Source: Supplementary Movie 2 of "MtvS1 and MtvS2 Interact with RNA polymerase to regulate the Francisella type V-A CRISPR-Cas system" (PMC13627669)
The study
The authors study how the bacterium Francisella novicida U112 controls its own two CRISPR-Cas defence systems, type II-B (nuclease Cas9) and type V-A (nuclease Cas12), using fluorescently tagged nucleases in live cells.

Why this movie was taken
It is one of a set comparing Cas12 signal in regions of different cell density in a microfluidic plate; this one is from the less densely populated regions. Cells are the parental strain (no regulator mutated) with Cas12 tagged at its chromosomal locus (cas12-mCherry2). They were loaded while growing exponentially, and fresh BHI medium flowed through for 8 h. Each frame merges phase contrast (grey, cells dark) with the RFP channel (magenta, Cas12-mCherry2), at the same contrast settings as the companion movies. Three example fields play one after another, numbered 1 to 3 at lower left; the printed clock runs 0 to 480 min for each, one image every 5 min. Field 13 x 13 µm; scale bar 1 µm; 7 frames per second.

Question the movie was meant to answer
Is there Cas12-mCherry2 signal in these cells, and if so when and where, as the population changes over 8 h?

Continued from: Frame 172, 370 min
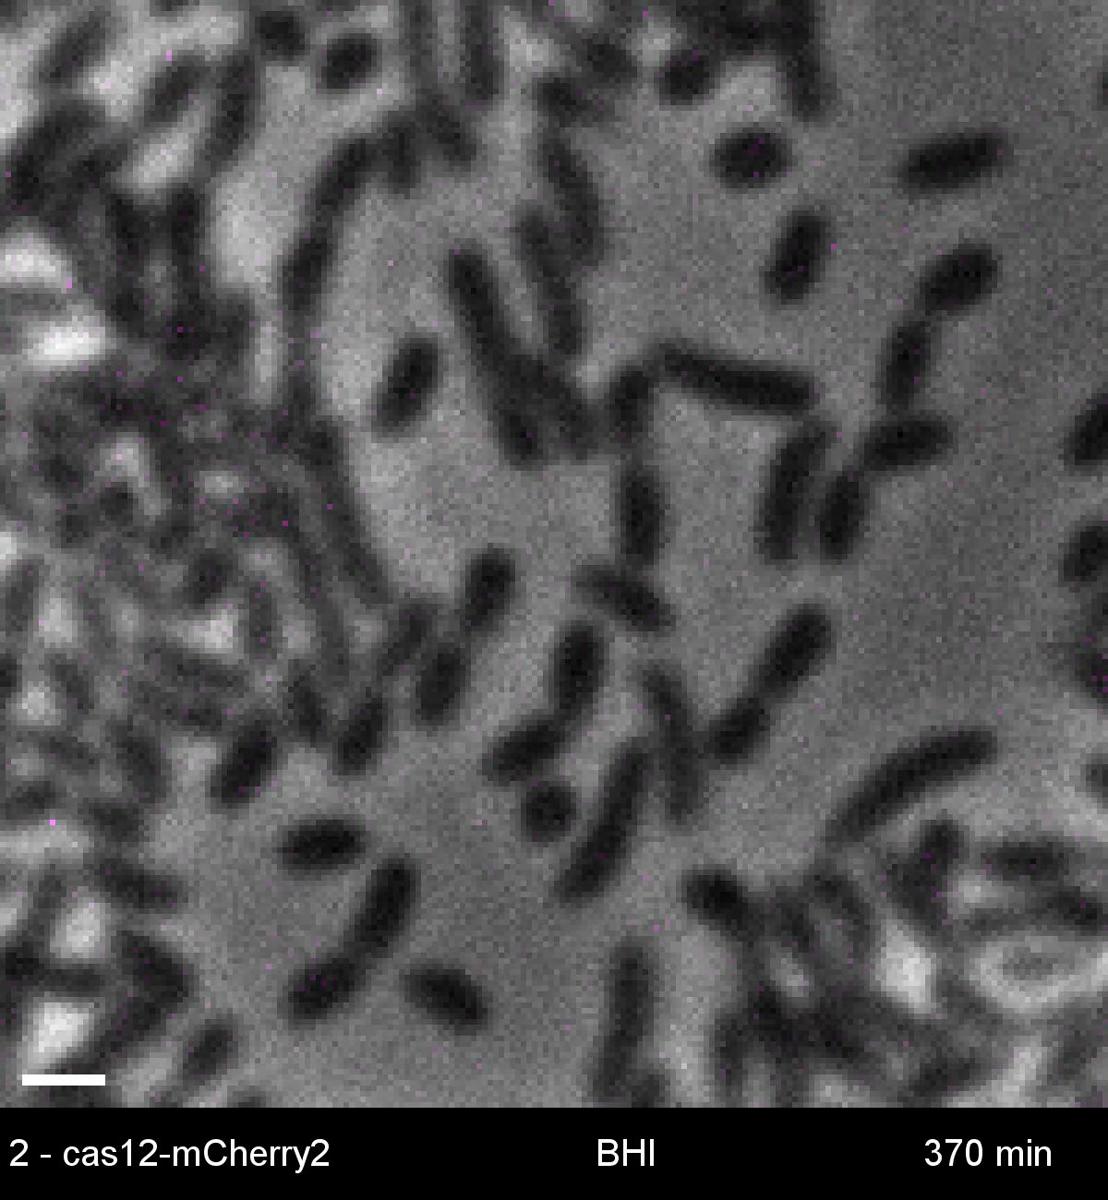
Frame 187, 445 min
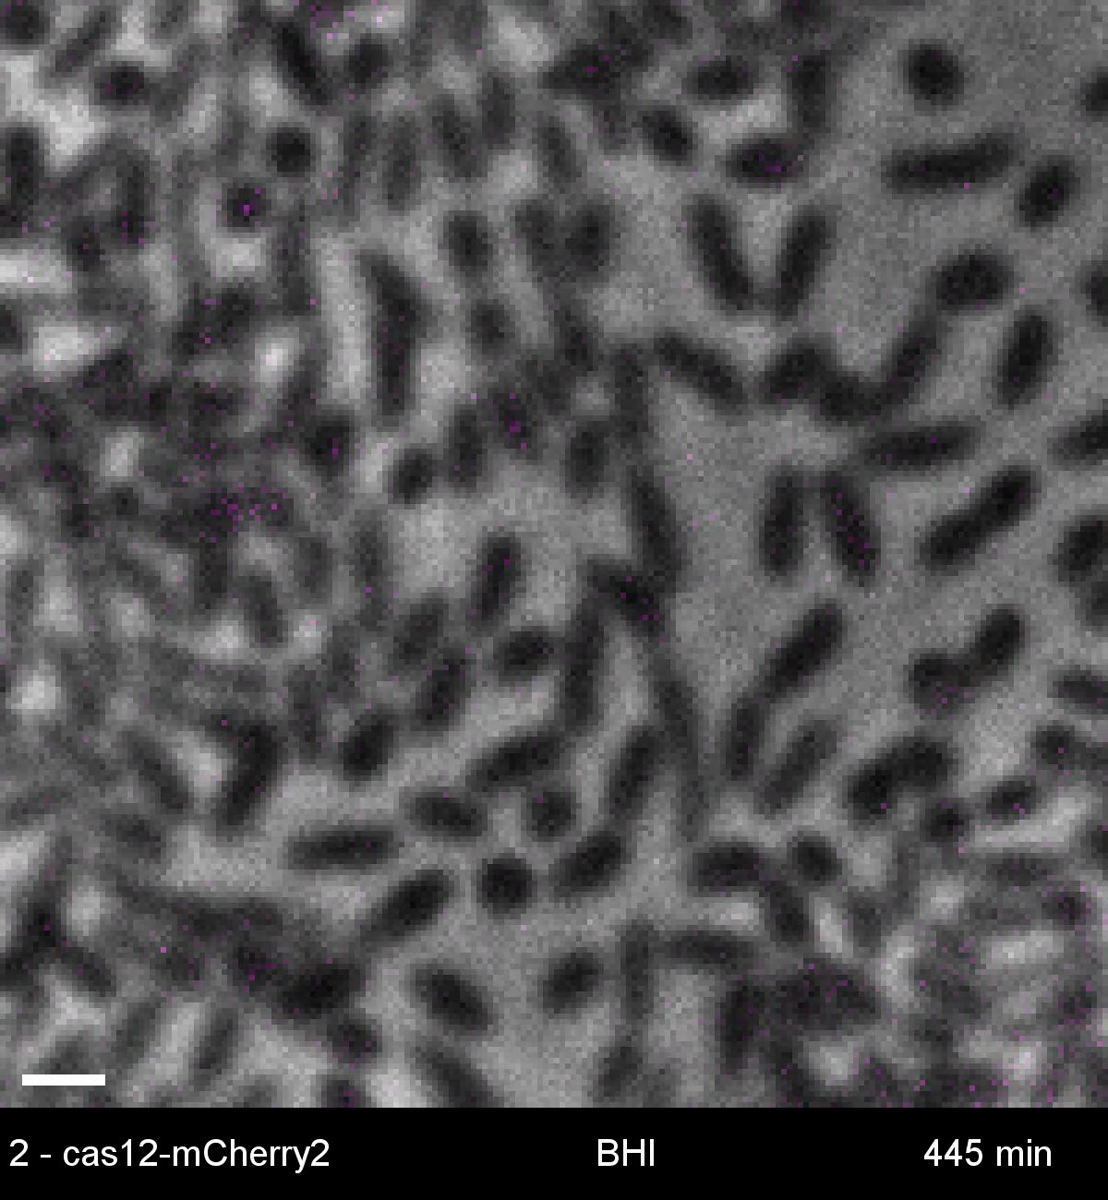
Growth nearly stops in the second population, and some cells then build a visible Cas12 pool. Division continues early: the long rod in the clearing has split into a bent pair by 385 min. But separate rods already lengthen only very slowly by 395 min, and over the whole interval the typical rod hardly changes length, although one isolated rod still goes from about 1.3 to 1.6 µm in 75 min. The stall comes first and spares neither packed nor loosely spaced cells.

Cas12-mCherry2 specks recur over one patch of the packed founder colony from about 405 min and are densest there by 435–445 min. By 445 min they also mark a round cell, which is either a rod seen end-on or a coccus, and trace a rod in the clearing, while open medium stays nearly clear. Signal in the packed patch may partly be weak fluorescence summed through stacked cells, but the lone rod cannot be explained that way. Less dilution probably helps Cas12 accumulate, perhaps with increased synthesis.

Onset close to field 1's, and in a loosely packed rod, suggests a shared change, such as depletion or a diffusible cue, rather than contact alone. Similar crowding in both fields still leaves time and density unseparated.

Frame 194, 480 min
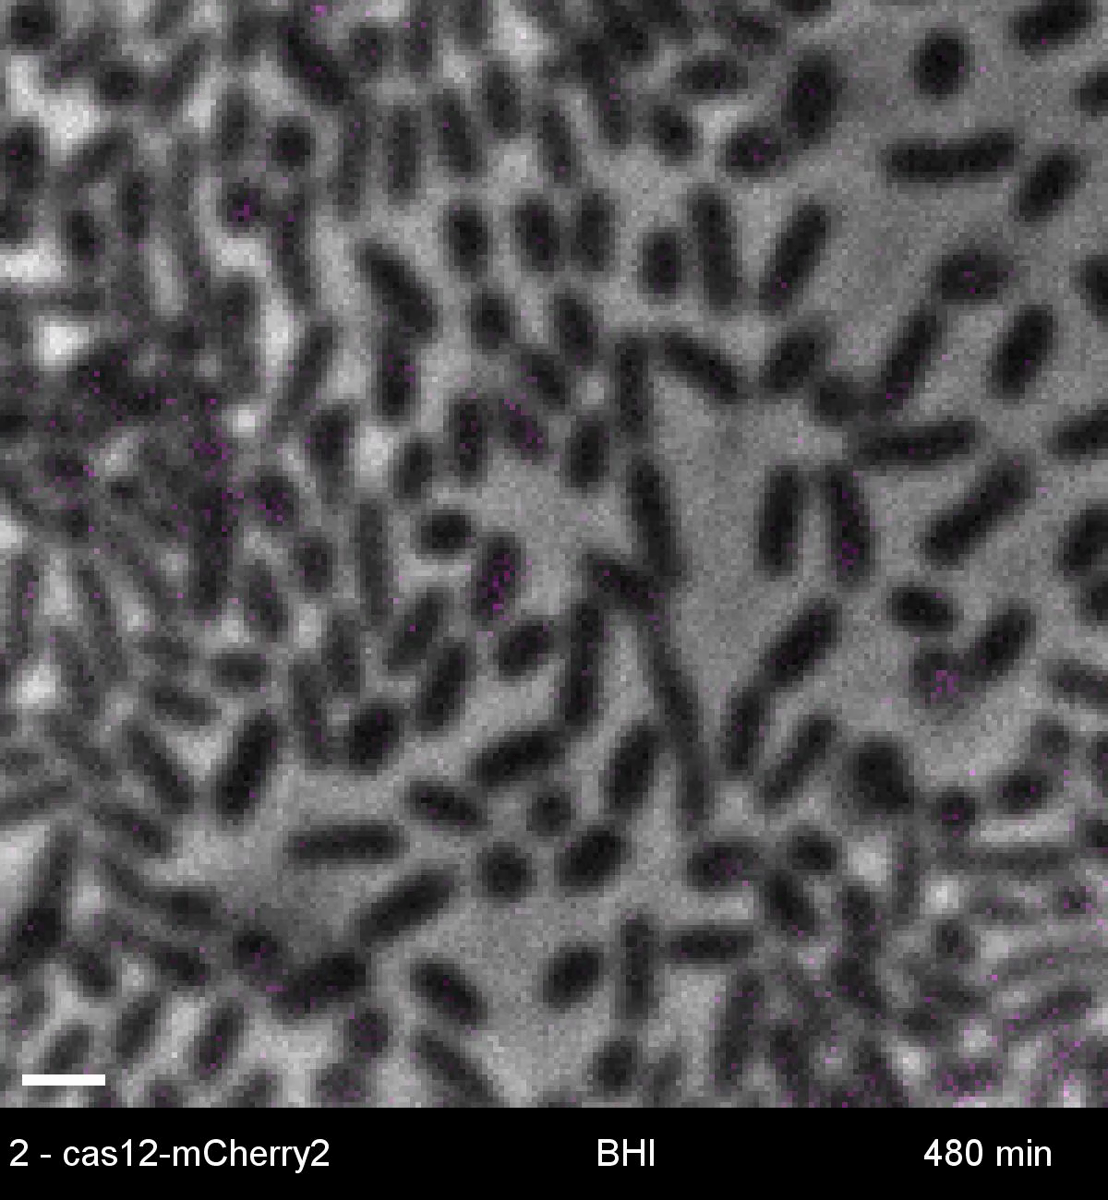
Cas12 accumulation is becoming a stable but patchy state as growth nearly stalls in the second population. One member of a loosely attached pair carries Cas12-mCherry2 in every view from 450 min, and the round cell marked at 445 min still glows at 480 min. By the end, a short rod beside the founder colony and several rods in the clearing are also marked, while neighbours of similar size and spacing stay dark. Cells sharing nearly the same medium thus differ, perhaps through noisy expression or unequal growth history, which a uniform crowding signal alone would not explain. The glowing pair member also turns paler, so tilt or damage could contribute there.

Most isolated rods barely lengthen in 35 min, more than half an earlier doubling time, so dilution is weak. Growth has not stopped everywhere: a long cell near the founder colony becomes two, and short cells still settle in gaps.

Both fields therefore end with faint Cas12 in a minority, appearing after about seven hours; time and crowding remain unseparated.

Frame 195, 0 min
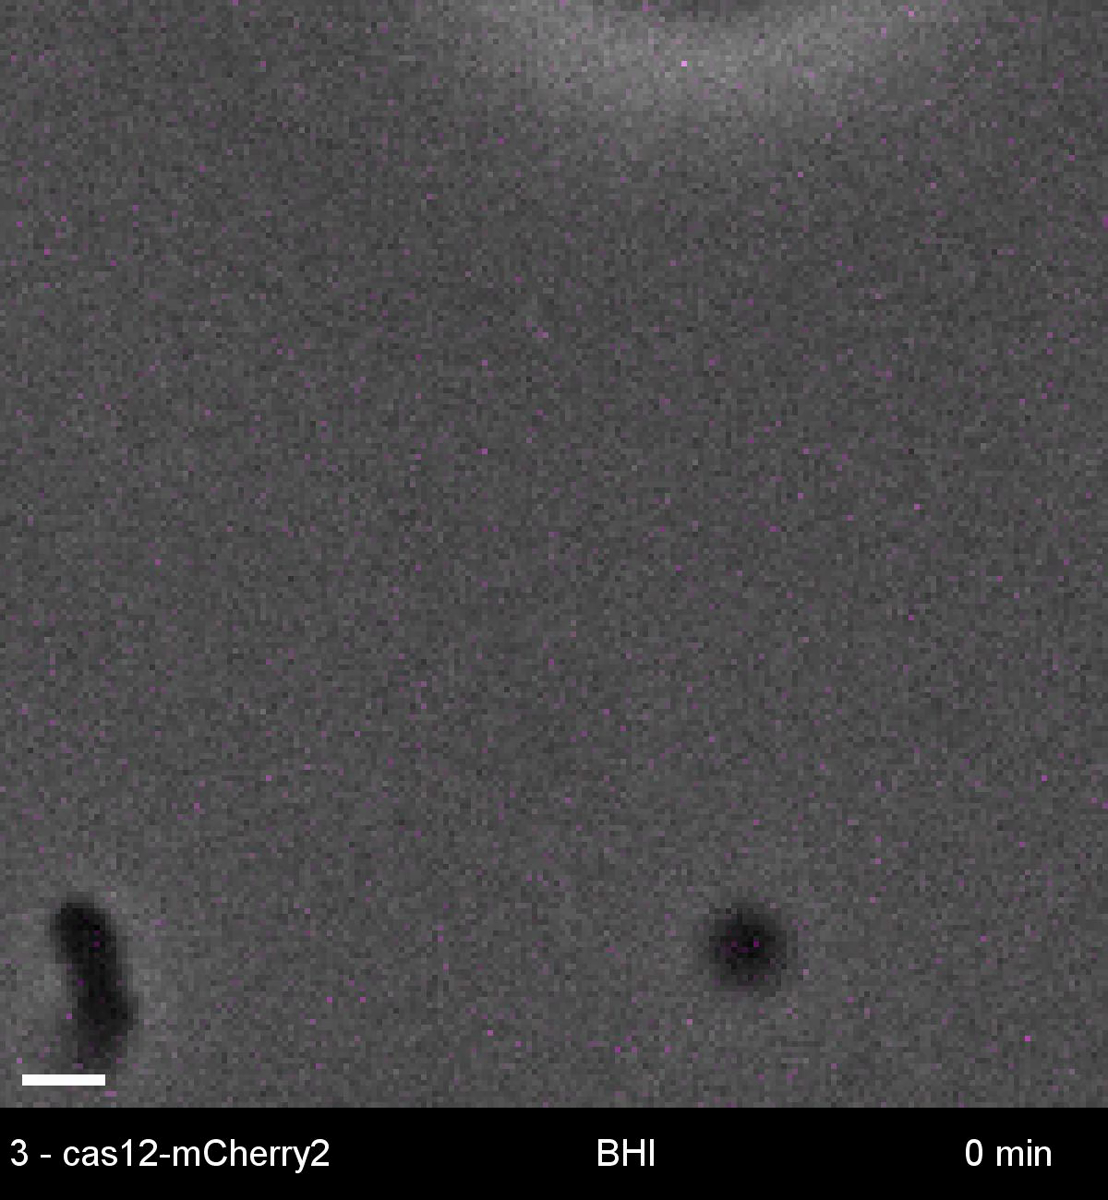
The movie now restarts with a third population, so the crowd has not been lost. The system is again at its sparse exponential-phase start, with two separate *Francisella* cells in fresh BHI. One is a rod about 2 µm long, bent near its middle with a faint waist and a blurred lower end. It may be approaching division, or be two daughters beginning to hinge, although a tilted cell would look similar. The other is round and somewhat wider than the rod. It is probably a rod attached end-on and slightly out of focus, but a rounded, stressed cell is possible; growth would help distinguish them.

Cas12-mCherry2 is undetectable again, with specks scattered over cells and medium alike. All three fields therefore begin without a visible nuclease pool, as expected if fast growth keeps Cas12 low. If this field fills at a different pace, the onset of its signal could help separate elapsed time from density, which fields 1 and 2 could not.

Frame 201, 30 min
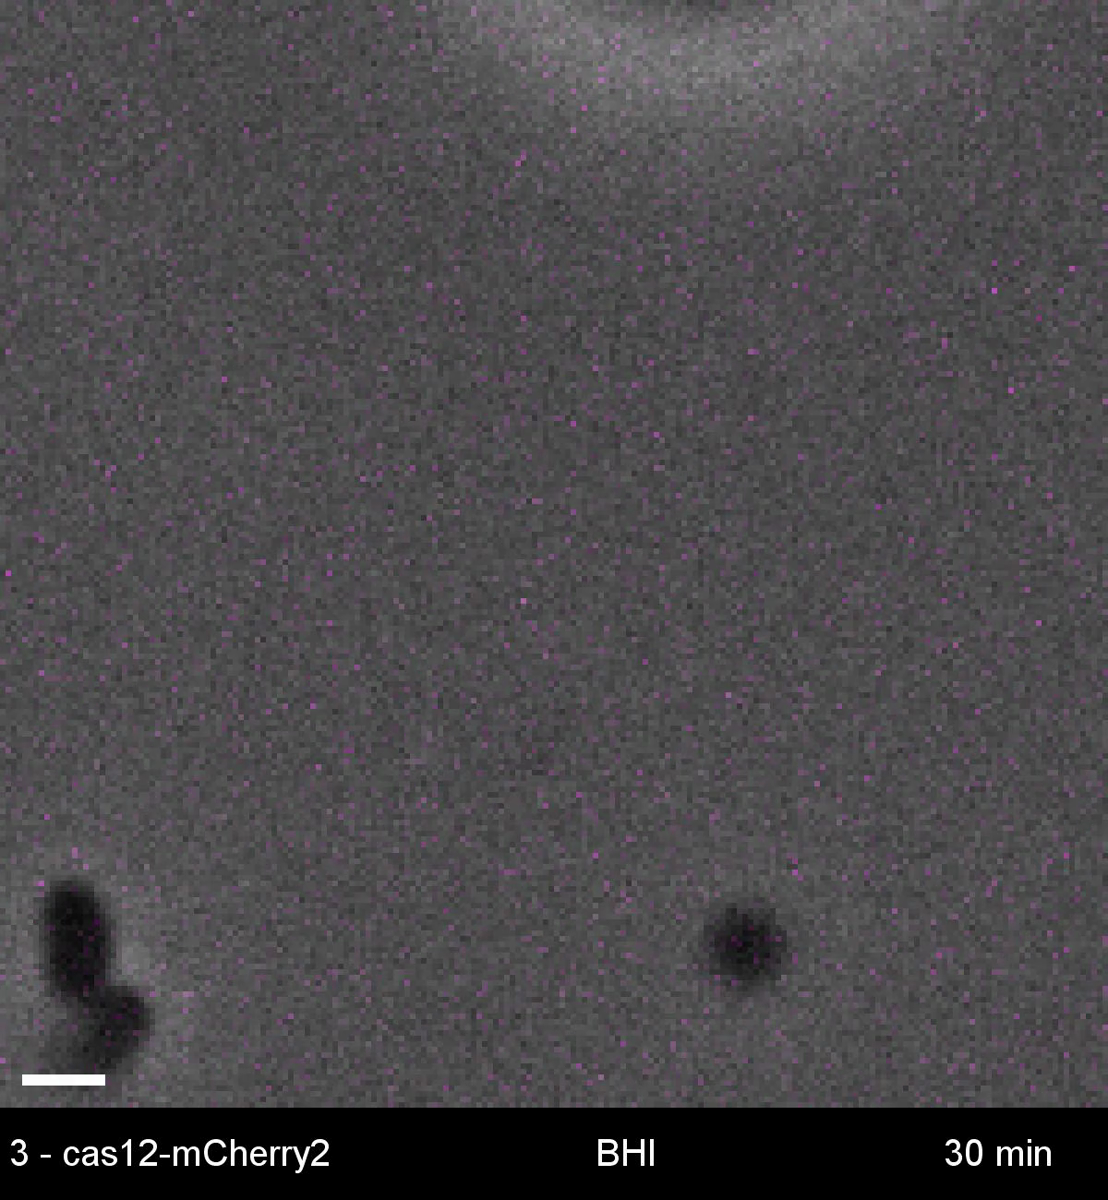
The founder rod completes division early, or was already dividing at 0 min, and its daughters have begun the same fast growth seen in fields 1 and 2. The faint waist is a deep notch by 5 min, then the two bodies hinge into a widening bend while still touching at their new poles, so the early waist was a division site. Whether the cytoplasms were already separated is beyond this resolution. The upper daughter lengthens from about 1.1 to 1.5 µm between 5 and 30 min, implying a doubling time near an hour. The lower daughter's far end stays blurred, so it is probably tilted off the surface and its growth cannot be measured.

The round cell keeps its place and diameter. This does not prove arrest, because an end-on rod would lengthen out of the focal plane; a stressed cell remains possible.

Cas12-mCherry2 specks fluctuate over cells and medium alike, so division and regrowth proceed without a detectable nuclease pool.

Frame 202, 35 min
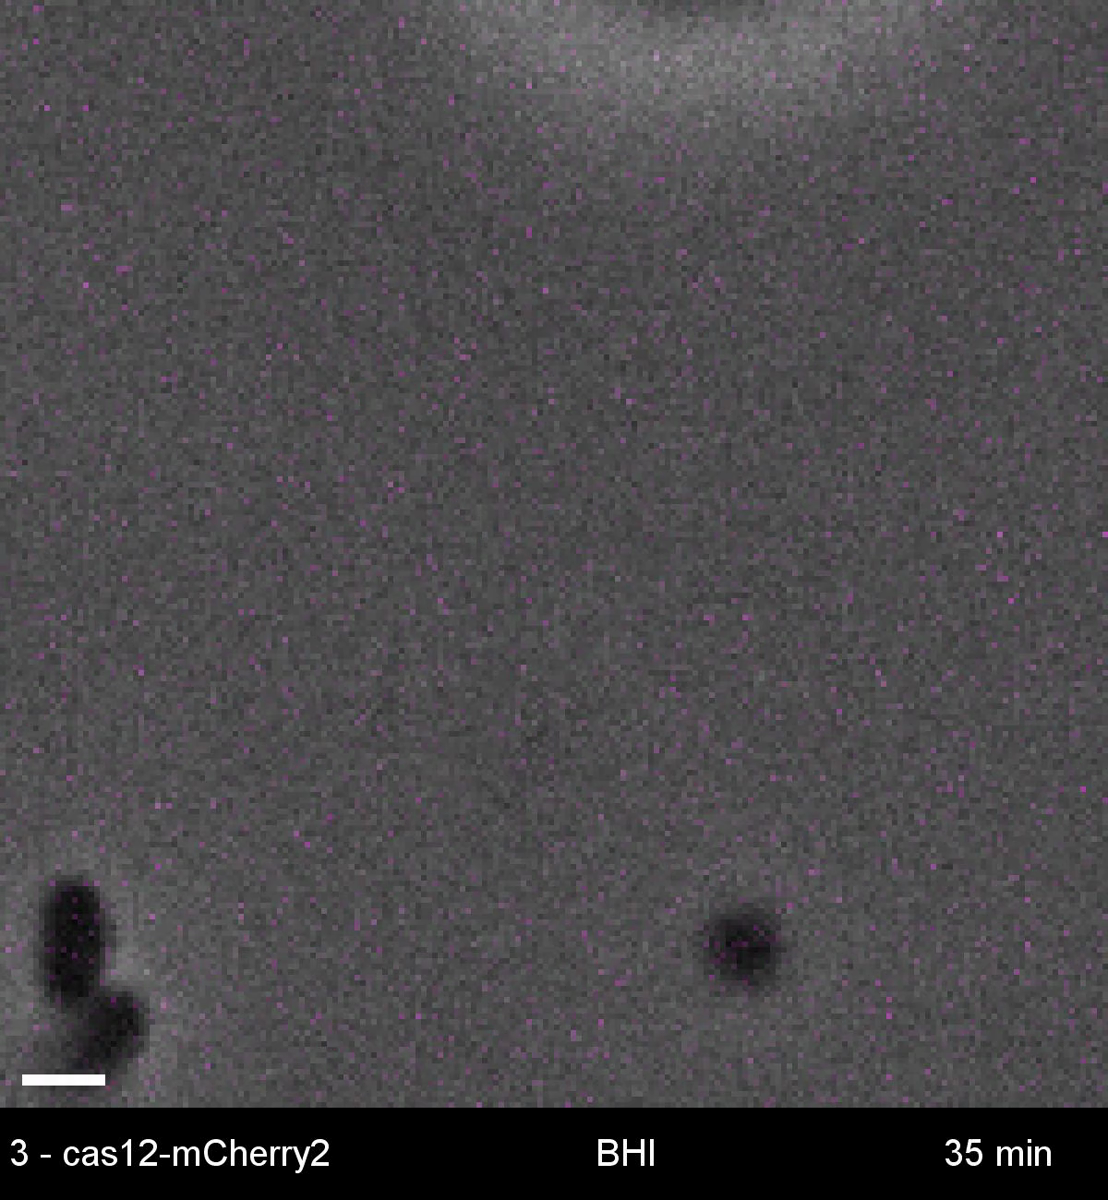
The third population did not visibly change beyond frame-to-frame variation, as expected for cells that double in about an hour and should lengthen by only some 6% in 5 min. The upper daughter is still about 1.5 µm long, and any growth is too small to measure here. It stands slightly straighter and the notch beside its sister looks a little sharper, which would fit continued hinging at the new poles, but a change this small needs later frames to confirm. The sisters still touch, and the lower one's blurred far end still suggests a tilted cell. The round cell also keeps its place and diameter, so whether it is end-on or stressed remains open.

A few faint Cas12-mCherry2 specks fall on the upper daughter, but they do not trace its body and similar specks lie over empty medium. A recently divided cell therefore still has no detectable nuclease pool.

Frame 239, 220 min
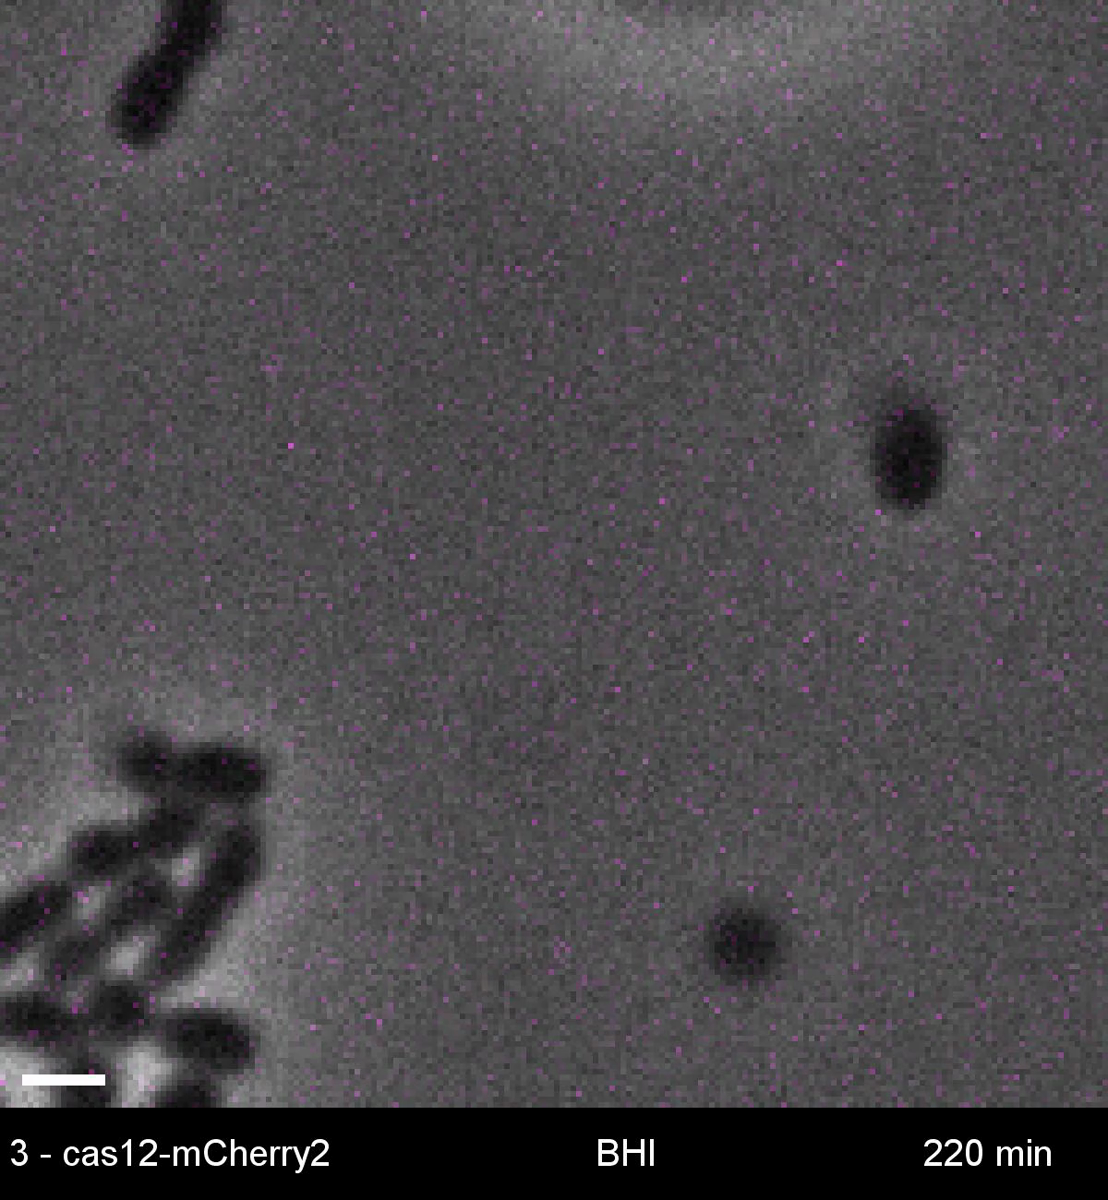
The third population repeats the fast growth of fields 1 and 2, building a microcolony without detectable Cas12. The upper daughter reaches about 2.3 µm with a waist by 65 min and is two cells by 95 min, again about an hour per cycle. Two founder daughters become roughly a dozen visible rods by 220 min, an undercount because the colony crosses the field's edge. New siblings hinge into V shapes and chains, then fold side by side, probably as growth pushes cells still touching near their poles.

A rod at the upper edge by 190 min becomes a longer, bent body, and another cell, probably tilted, settles in the clearing by 220 min.

The round cell has kept its place and diameter for nearly three doublings, making arrest more likely, though an end-on rod shedding daughters remains possible. It lacks Cas12-mCherry2 too; if arrested, stopping growth alone does not guarantee a visible pool, unless synthesis has also ceased.

